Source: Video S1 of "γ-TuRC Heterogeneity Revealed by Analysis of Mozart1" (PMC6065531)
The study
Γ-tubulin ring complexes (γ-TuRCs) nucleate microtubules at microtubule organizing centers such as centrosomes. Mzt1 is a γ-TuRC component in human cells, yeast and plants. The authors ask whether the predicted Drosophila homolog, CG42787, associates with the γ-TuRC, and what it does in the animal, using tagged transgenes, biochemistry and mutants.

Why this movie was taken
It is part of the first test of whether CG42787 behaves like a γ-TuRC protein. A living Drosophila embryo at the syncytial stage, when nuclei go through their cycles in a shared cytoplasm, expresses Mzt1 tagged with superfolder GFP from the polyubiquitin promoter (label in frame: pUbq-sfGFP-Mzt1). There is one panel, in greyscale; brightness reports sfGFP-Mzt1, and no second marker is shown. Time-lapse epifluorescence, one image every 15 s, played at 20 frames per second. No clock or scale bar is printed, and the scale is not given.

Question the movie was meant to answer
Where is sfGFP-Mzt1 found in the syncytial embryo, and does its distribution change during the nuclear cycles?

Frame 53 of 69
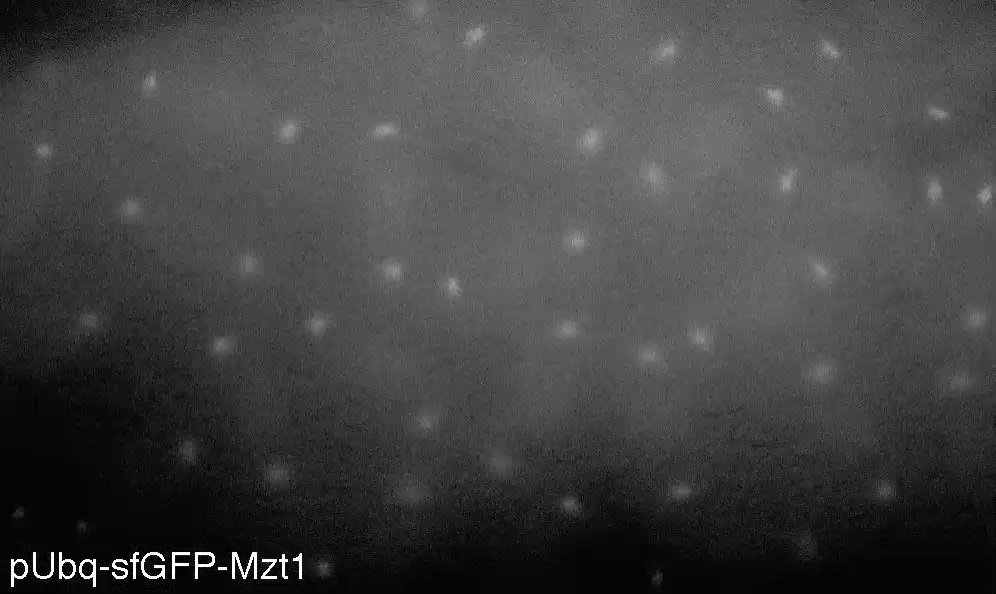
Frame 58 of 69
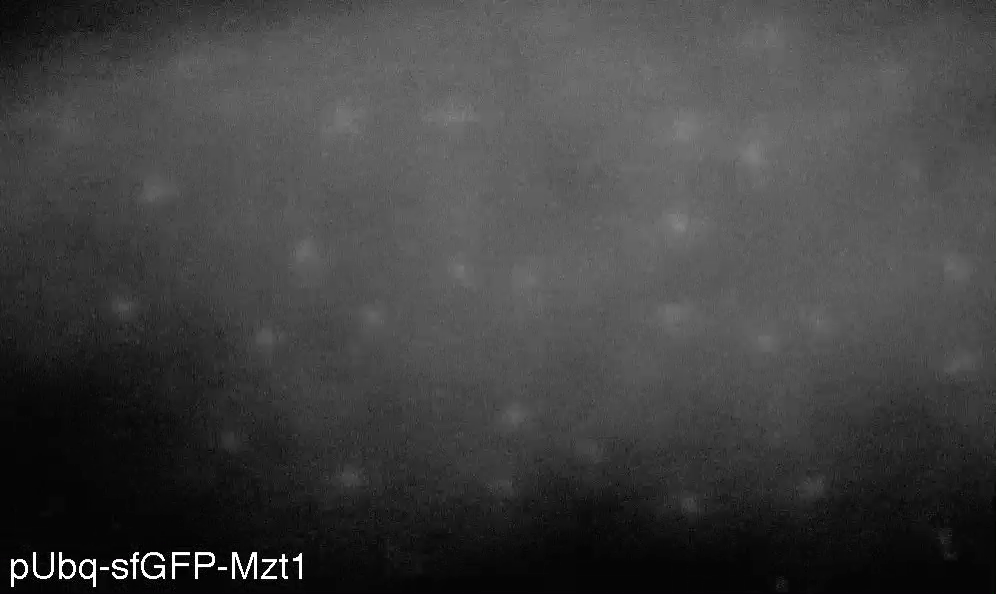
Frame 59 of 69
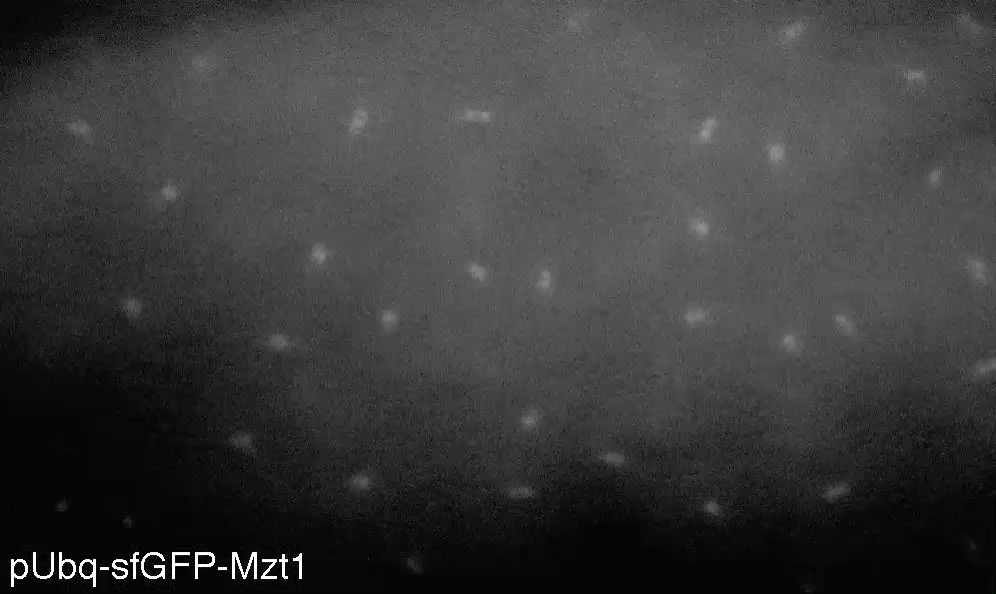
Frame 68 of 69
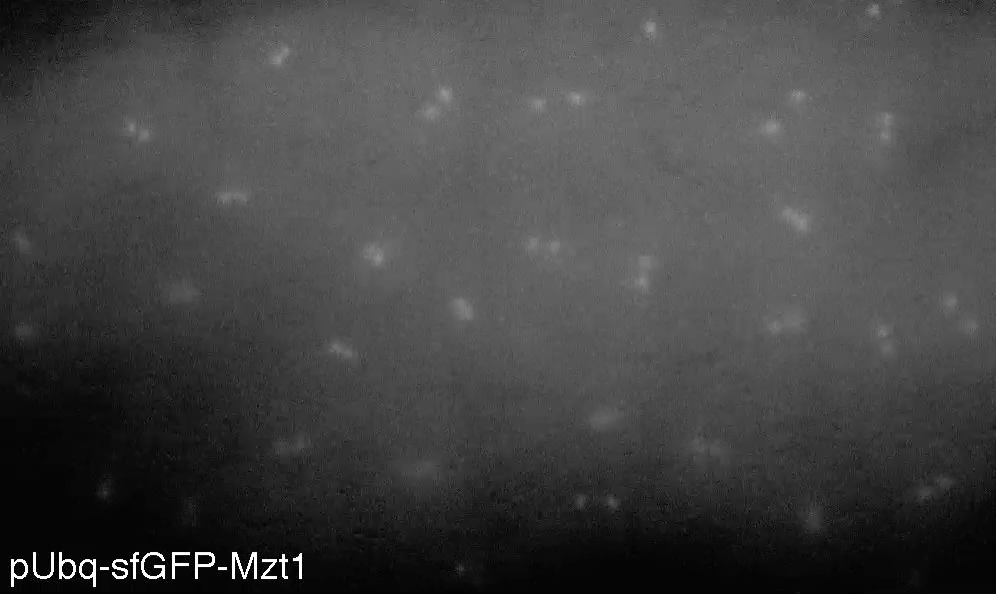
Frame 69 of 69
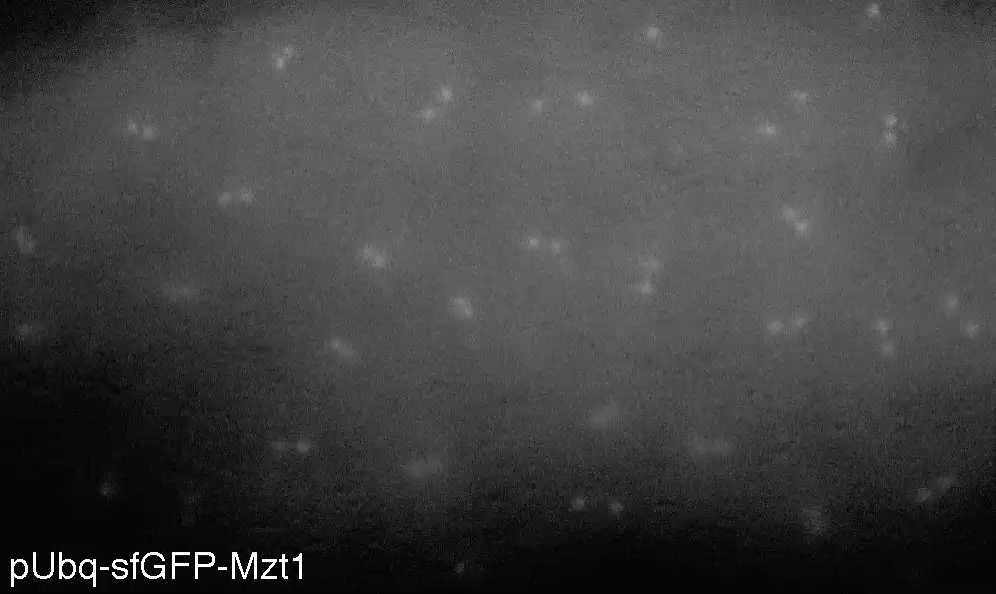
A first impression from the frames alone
The two poles of one spindle split at different speeds. Frames show that the upper pole of the central spindle is clearly two foci by frames 59-61 and about twice as wide as its opposite pole at frame 69. The spindle to its upper left also has one well-resolved pole and one barely two-lobed. The earlier notes described stagger between poles, not within one spindle. Inference: timing is set partly at each centrosome (age, local tethering, astral forces, or the amount of pericentriolar material) and not only by the shared cytoplasm. Splitting partly along the viewing direction could mimic delay.

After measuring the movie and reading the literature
One spindle's two poles split out of step
In one dividing spindle of a fly embryo, the centrosome at one end pulled into two visible dots about 50 seconds before the one at the other end, but in most other spindles the mismatch is small and could be tilt in this single-plane movie.

The decisive test, three-dimensional distances with a centriole marker, cannot be run here, and the other two movies show testis and sperm material. The evidence is one embryo and nine spindles.

What is seen: when a fly embryo's spindles finish dividing, the centrosome at each pole splits in two. In the central spindle the upper pole's two dots are 47 px apart in the last frame and the lower pole's 23; at frame 61 they were 16 and 10. In the spindle to its upper left, the values are 25 and 14. Noise is about 1 px. Poles were followed from the start, so partners are known. Six of nine spindles differ by at least 4 px, but only these two by 10 or more, and three match within 2 px. The reader picked the extremes.

Is it delay? For the central spindle, probably. The lower pole follows the upper one's curve about 57 s later (error 0.71 px, against 2.23 px for a shrunken copy), and the lag is 46-56 s at four spacings. Its two dots are equally sharp at the last frame. Against this, they were unequally sharp at frames 66-67, a cruder fit favoured shrinkage, and about six frames decide the result.

For the other spindles the same test does not favour delay. Of six with a clear mismatch, delay wins in two and shrinkage in four, including the reader's second spindle. Pairs that look short also lie closer to the spindle axis (rho 0.66, 18 poles), as tilt in depth would give. Tilt, or slower separation, may explain these.

Partner poles are no more alike than random pairs (p=0.37), but the correlation interval, -0.45 to 0.44, is too wide to claim independence, and tilt would also scramble partners. No wave across the field was found.

What is untested: cause. Age, tethering and astral force have no marker, and Mzt1 brightness before splitting does not predict spacing.

The source paper uses the film only for localisation; Figures 1 and 2 contain no embryo imaging. The nearest paper opened, PMC9210305, reports 306 +- 66 s for separation in control embryos, a spread as large as this lag. What remains new is one spindle whose poles differ, a modest example of known variation. I found no pole-by-pole comparison in what I read.

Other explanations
A) Projection (tilt in depth). For 28/7: probability 0.3. For the second spindle (36/41) and the smaller mismatches: 0.5. FOR: shrinkage beats delay in 4 of 6 mismatched spindles; over 18 poles, pairs nearer the spindle axis look shorter (rho 0.66, p=0.003; 0.58, p=0.015 without pole 28), as expected if separation is perpendicular to the spindle and partly into depth; unequal sharpness at poles 10, 3, 41, 7 (0.57, 0.33, 0.28, 0.25). AGAINST: equal sharpness of pole 7 at frame 69 and its near-perpendicular axis (86 degrees); closely spaced pairs constrain sharpness poorly (simulation 90th percentile 0.29 at 10 px); sharpness asymmetry versus spacing is weak (rho -0.37, p=0.07). B) Same start, lower speed at one pole: 0.07; the delay fit argues against it for 28/7, but the shrinkage fits elsewhere would equally suit it. C) Blur, drift or tracking error: below 0.05; differences far exceed noise. D) Timing wave across the embryo: no x, y or radial trend (p>0.1) and non-partner neighbours differ as much as all pairs (8.4 vs 8.0 px), so it does not explain 28/7.

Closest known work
Nearest: PMC9210305 (opened). Live cycle-13 control embryos: centrosome pairs take 306.3 +- 65.8 s (SD, 32 centrosomes, 2 embryos) to separate. Same: normal pair-to-pair spread as large as our about 50 s lag. Differs: duration to full separation, not grouped by spindle in the part read. What is left as new: one spindle whose two poles differ. PMC4046630 (opened, passages): old and new separating centrosomes differ in Asl; no pole-to-pole timing in the passages read. PMC8767211 (opened, passages): near-synchronous cycles, separation at end of mitosis/start of S phase, tilt treated as a confound; no pole-to-pole timing in the passages read. PMC9156973, PMC7433902, PMC5474744: search openings only.

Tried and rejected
First fits lost a sister at poles 28 and 38; replaced by template tracking. A check returned nothing. The first delay fit extrapolated flat outside the data; repeated on in-window frames for all nine spindles. Pole 13 fits invalid at the top edge, so spindle 9/13 is excluded. Sister nuclei at frame 1 could not be assigned, so partner matching at the previous split is untested. The early convergence of pair spacings (CV 0.25 at frame 1 to 0.05 at frame 30) fits staggered starts but also rotation into the plane, so it is not counted as decisive. Flux, sigma and position gave no significant correlation with spacing.

